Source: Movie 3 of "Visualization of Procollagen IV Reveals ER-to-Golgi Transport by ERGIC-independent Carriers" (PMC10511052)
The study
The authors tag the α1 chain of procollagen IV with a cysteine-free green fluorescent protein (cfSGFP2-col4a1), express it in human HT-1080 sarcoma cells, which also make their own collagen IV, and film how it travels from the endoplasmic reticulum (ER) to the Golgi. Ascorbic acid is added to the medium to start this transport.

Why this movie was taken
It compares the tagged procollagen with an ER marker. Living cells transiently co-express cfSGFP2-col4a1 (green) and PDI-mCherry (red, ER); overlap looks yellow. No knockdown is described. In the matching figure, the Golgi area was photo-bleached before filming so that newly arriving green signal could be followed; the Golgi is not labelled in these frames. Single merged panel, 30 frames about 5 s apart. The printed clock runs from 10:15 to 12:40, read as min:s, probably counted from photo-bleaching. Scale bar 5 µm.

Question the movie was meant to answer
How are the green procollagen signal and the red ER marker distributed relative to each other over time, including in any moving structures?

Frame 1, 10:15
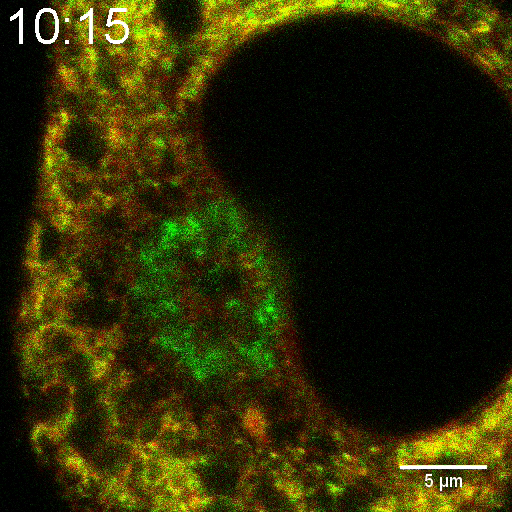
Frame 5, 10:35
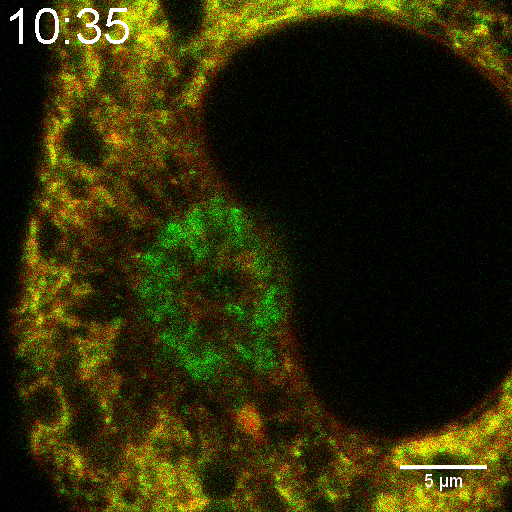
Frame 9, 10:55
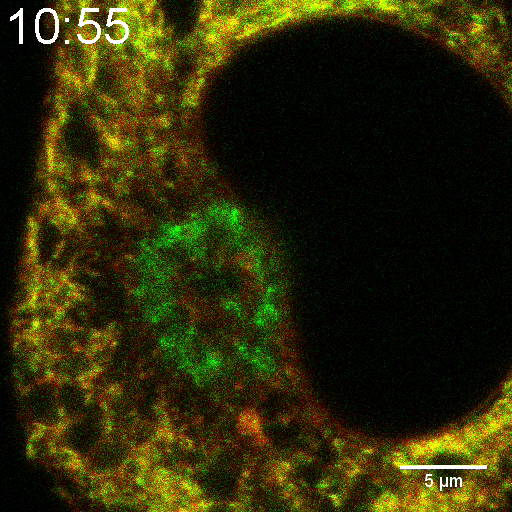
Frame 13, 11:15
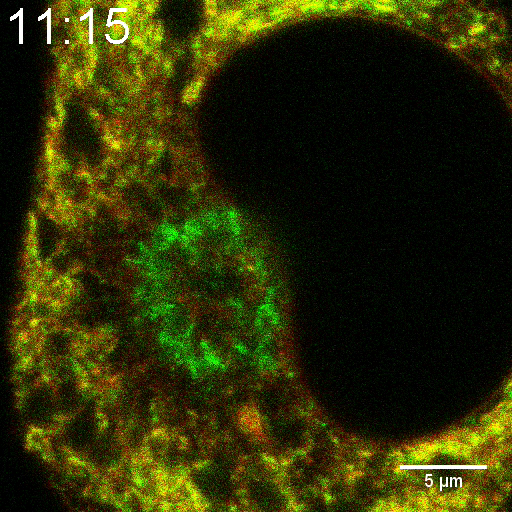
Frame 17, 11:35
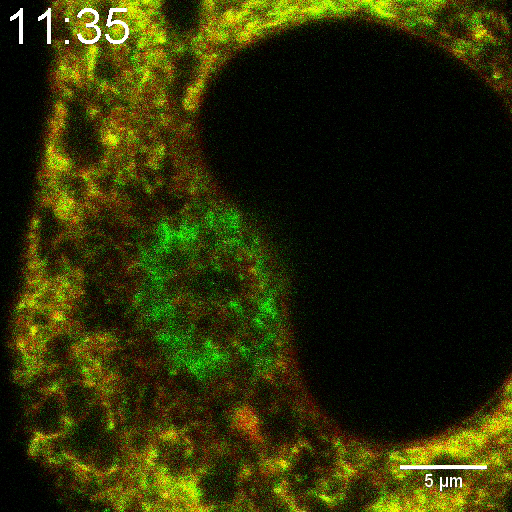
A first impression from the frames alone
Perinuclear ER next to the Golgi stays PDI-positive but procollagen-poor, more than 10 minutes into the clock. Seen: the nuclear rim in the hollow and the dim ER around the ring carry PDI with little procollagen in every frame, whereas ER above and below the nucleus is rich in both. Established: soluble proteins usually mix through a continuous ER lumen within minutes. Inference: if the deficit is a footprint of the Golgi bleach, procollagen IV must be moving very slowly in the ER, perhaps because it is in long trimers or held by chaperones. If it is not a bleach footprint, the cell keeps procollagen out of this ER and the nuclear envelope. Either reading would be informative; the clock zero at bleaching is only probable.

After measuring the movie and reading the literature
Procollagen-to-PDI ratio is uneven across the ER
In the one cell filmed, the ER near the Golgi and along most of the nuclear edge shows less tagged procollagen relative to the ER protein PDI than distant ER does, but a procollagen-dim zone was already visible there before bleaching and no refilling is seen, so a slowly filling bleach mark is not the best explanation.

First, what could not be done: the test that would settle this, a procollagen/PDI map before bleaching, is impossible because the paper prints only green before bleaching, and no other movie opened contains PDI. Everything measured comes from one cell.

The reader noticed that ER lining the hollow of the nucleus and surrounding the Golgi looks red rather than yellow, and asked whether this was a slowly filling bleach mark or ER that procollagen avoids.

The colour difference is in the pixels. Green/red is about 0.70 within 3 µm of the Golgi and rises smoothly to about 1.0 at the far ends of the cell; at equal brightness a 15-20% deficit remains. Along the nucleus the ratio dips in all five readable sectors. The outer cell margin dips too, so I modelled red as blurred green plus an offset. That accounts for the cell margin and for the top of the nucleus, but leaves red 21-51% too strong in the other four rim sectors, most in the hollow. The deficit is therefore neither purely optical nor confined to the Golgi side, although it is deepest there. An axial colour offset remains untested.

The ratio appears to refill during the movie. Most of this is one jump between frames 12 and 13, in green only, across the whole field and even in the empty nucleus: an acquisition step. Within the stretches before and after it no slope is clear. The means do differ by 4-7% between stretches, alongside a small drift, so a weak recovery is not ruled out.

Fig. 2C shows this same cell before bleaching with the procollagen-dim collar already present. The bleach circle closely fits the Golgi, while the low-ratio territory passes its edge without a step. A second cell, Fig. 1B, has perinuclear PDI without procollagen and no bleaching described. A bleach footprint as the main cause is therefore unlikely (about 10%), and the inference of nearly immobile procollagen IV is unsupported.

What remains is modest: a cargo and a retained chaperone differ in ratio across the ER. Non-uniform procollagen I in the ER is already published. The more novel reading, sieving out of the nuclear envelope, matches a published proposal about narrow junctions, and a1AT-GFP does mark a thin nuclear line. Against it, the top rim shows no residual deficit and both cells of Fig. 1C show a faint procollagen rim. I give it 12%. The cause of the uneven ratio is untested.

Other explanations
(a) Mostly optical or display effect (about 15%). For: dip at the outer cell margin, brightness dependence, top rim fully explained by the blur model. Against: the same model explains the margin but leaves 21-51% red excess in 4 of 5 rim sectors and 9-14% in the collar. An axial colour offset on a sloping nucleus is untested (single plane).

(b) Bleach footprint with very slow procollagen IV as the main cause (about 10%). For: the hollow is deepest; small 4-7% rise between segments. Against: dim zone before bleaching, no step at the circle edge, deficit on far sides of the nucleus, no clear slope within segments. A minor footprint on top is not excluded.

(c) Red-only material, such as mCherry in lysosomes or PDI recycling near the Golgi, as the main cause (about 10%). A red-rich blob lies below the ring throughout (initial frames); untested.

(d) Specific exclusion from the nuclear envelope, a possible mechanism within the best explanation for the rim only (about 12%; not added to the total). For: residual rim deficit in 4 of 5 sectors; a1AT-GFP shows a thin nuclear line in 1 of 1 cell. Against: top rim shows none; Fig. 1C shows a faint procollagen rim in 2 of 2 cells.

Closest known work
Nearest by system: PMC11930776 (opened at passages), same laboratory, procollagen X with PDI-mCherry in HT-1080. Same: procollagen merges with PDI in the ER and PDI is excluded from the juxtanuclear procollagen region after ascorbate. Differs: no procollagen-poor ER or nuclear rim in the passages read.

Nearest by idea: PMC13255678 (opened at passages), procollagen I is non-uniform in the ER, in condensates enriched in PDIA1/PDIA6, with fast FRAP exchange. Differs: collagen I, stellate cells, discrete condensates.

PMC11239909 (opened at passages): proposes, without showing it, that 7-20 nm ER-nuclear envelope necks keep large complexes out. Differs: no procollagen in the passages read.

Left as new: a measured procollagen IV/PDI ratio gradient and partial rim deficit, in one cell. The five searches gave no direct report.

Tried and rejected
First distance masks lost bright ER through a bad overlay threshold and were redone. Apparent refilling (+14 to +28% rim) was mostly a one-frame green gain step. Lateral misregistration: zero. Pure channel blur plus offset: explains the cell margin and top rim, not the other 4 rim sectors. Pure green background error: regions keep their order. Dark holes inside the ER do not show low G/R. Movies 1, 8, 9 and 2 give no ratio because PDI is absent.

